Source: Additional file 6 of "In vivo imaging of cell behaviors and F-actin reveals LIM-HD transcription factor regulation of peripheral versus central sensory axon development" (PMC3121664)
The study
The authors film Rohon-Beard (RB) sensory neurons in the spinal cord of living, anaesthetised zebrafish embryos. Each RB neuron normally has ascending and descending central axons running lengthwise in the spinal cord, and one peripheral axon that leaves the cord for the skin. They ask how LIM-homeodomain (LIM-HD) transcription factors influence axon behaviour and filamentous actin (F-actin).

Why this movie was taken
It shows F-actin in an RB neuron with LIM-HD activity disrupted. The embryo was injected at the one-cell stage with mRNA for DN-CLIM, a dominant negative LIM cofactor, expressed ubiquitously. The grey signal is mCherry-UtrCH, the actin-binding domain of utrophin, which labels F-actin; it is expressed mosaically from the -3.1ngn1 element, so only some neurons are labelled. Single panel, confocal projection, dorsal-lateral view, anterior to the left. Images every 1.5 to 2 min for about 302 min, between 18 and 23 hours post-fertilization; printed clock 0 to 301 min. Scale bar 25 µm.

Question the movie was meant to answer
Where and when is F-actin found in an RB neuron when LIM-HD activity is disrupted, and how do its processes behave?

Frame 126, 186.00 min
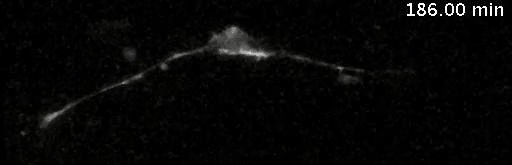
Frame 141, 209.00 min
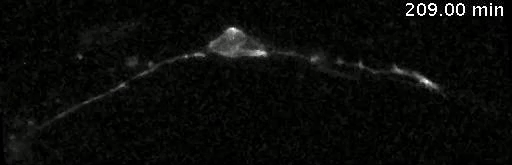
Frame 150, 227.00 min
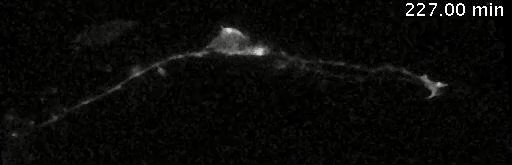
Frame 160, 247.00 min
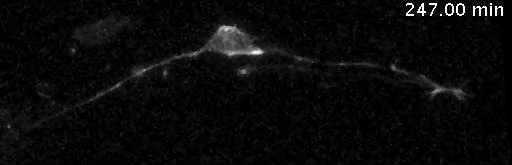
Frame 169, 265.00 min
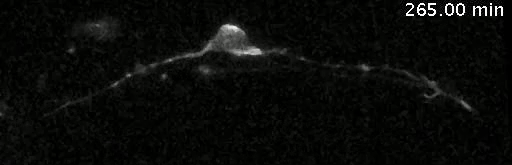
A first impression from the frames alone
A faint elongated labelled structure appears and then breaks up into a cluster of round bodies. The notes do not mention this. A hazy, oblique band about 20-25 µm long is just detectable by about 172 min and clear from 209 to 257 min. It shortens and gains a brighter core at 265-269 min. By 279 min it is a loose group of separate round bodies a few µm wide, which spread further by 299-301 min. Smooth band to several rounded fragments within about 15 min resembles apoptotic fragmentation. It could also be a phagocyte loaded with debris, a migrating or flattened skin or crest-like cell changing shape, or several cells drifting into focus. If it is a dying cell that expresses the ngn1 element, neuronal death would be a separate possible effect of DN-CLIM. The anatomical layer is unknown in this projection.

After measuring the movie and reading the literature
A faint bystander cell breaks apart, probably dying
Near the filmed neuron, one faintly labelled cell slowly brightens, changes shape, and within about ten minutes breaks into several small round bodies, most likely an ordinary dying cell, though no death marker was used.

No death marker, nuclear label, depth or cell-type information exists for this event, so death itself is untested. What is counted is one break-up, of one cell, in one of six movies viewed.

A second labelled object lies dorsal to the ascending axon, about 25-28 µm from it, first detectable in averages of frames 93-116. Part of its appearance is better visibility, because background steps up at frames 111 and 141. Its signal also grows between steps, although the neuron's soma brightens by about 23% in the later stretch, so some of that rise may be shared focus or gain.

For over an hour it is a smooth oblique patch, about 30 by 10 µm, with no visible axon. At 261 min a bright patch forms and it shortens from 29 to 21 µm, then re-extends to 31. At 275-277 min it forks, and by 283-285 min it is a group of rounded bodies about 4-7 µm across. Counted as pieces it goes from one or two to six or eight. Against this, a lower threshold gives seven, then only three or four at the end, and summed signal rises by 27% at break-up and 48% by the last frame, so material entering focus is not excluded. Two faint cells in S1 and S4 stay whole, but they are brighter and carry a different reporter.

Apoptosis-like fragmentation of a bystander cell remains the best reading, about 80% likely, because the pieces form inside the old outline through forked intermediates while the neuron dims. Drift into focus, a phagocyte and a living blebbing cell are the rivals. The cell's type and the cause are unknown.

That DN-CLIM kills neurons is not supported: one event in one of four DN-CLIM movies and none in two wild-type movies is too few, and the other movies were sampled, not read frame by frame. Embryos were injected with plasmid and RNA and chosen for morphological defects. The nearest paper opened, from the same laboratory, warns that excess plasmid causes cell death and that very bright cells often die; this cell is dim, so that cause is only plausible. Spinal neurons that shrink, bleb and fragment were filmed after laser injury. What is left as new is one unmarked example.

The source text searches do not mention it, and Figure 6A ends at 153 min, before the cell is clear; Figures 4 and 5 do not show it. Death-marker counts in control-injected and DN-CLIM siblings would decide.

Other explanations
(1) Several intact cells or already separate pieces drifting into focus: about 7%. For: one projection; summed signal rises 27-48% and area about 50%. Against: no background step at break-up until frame 186; pieces arise inside the band's footprint through forked shapes and are 4-7 µm, smaller than cells. (2) Debris-loaded phagocyte, or phagocytes taking up label: about 6%. For: bright core, pieces spread. Against: little centroid movement and a nearly uniform band for about 85-95 min beforehand. Later engulfment of the pieces stays possible. (3) Living cell (crest or skin) blebbing, changing shape or dividing: about 6%. For: re-extension at frame 173; fewer pieces at the end by the lower threshold. Against: 6-8 pieces by the relative threshold, too many for division, and separate bodies still seen at the last frame. (4) Display, codec or gain artefact: about 1%. Against: soma and background do not change in parallel.

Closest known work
Nearest: PMC2818709 (opened, passages), same laboratory and labelling approach; says too much DNA gives extensive cell death and very bright cells often show toxicity and death. Same: mosaic plasmid labelling in zebrafish embryos. Differs: a general warning, not a filmed dim cell or DN-CLIM. Left as new: only one unquantified example. PMC4553390 (opened, passages): zebrafish spinal motor neurons shrink, bleb and fragment with Annexin V signal and are engulfed. Same: fragmentation in outline. Differs: UV-induced, identified neurons, death marker. PMC13522565 (opened, passages): clearance of fragmented apoptotic targets by embryonic zebrafish epithelium, mentions spontaneous death; earlier stage, mainly Bax-induced. PMC11471799 (opened): the searched words gave only a reference-list hit; epidermal apoptosis in hai1a mutants known from its abstract only. Searches found no report of DN-CLIM-induced death in zebrafish sensory neurons; the original DN-CLIM papers were not retrieved, so this is not proof of absence.

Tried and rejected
Background steps as the whole explanation: steps at frames 62, 111, 126, 141 and 186, none at break-up. Signal conservation: not strict, +27% at break-up and +48% by frame 187, so it weakens but does not remove the focus rival. Piece count at the lower threshold is non-monotonic (7, then 4 and 3). Peak counting uninformative (2-10 peaks even before break-up); the coefficient of variation hardly changes at break-up (0.52-0.58 before, 0.46-0.61 after). Blob fitting gave many noise detections. The axon-distance estimate fails at frames 173-175 (13-16 µm), where it picked another feature, and at 181-187 it reads 22-23 µm. Control cells in S1 and S4 carry another reporter and are brighter. Small round bodies near the ascending tip from frame 1 were not counted as fragments.

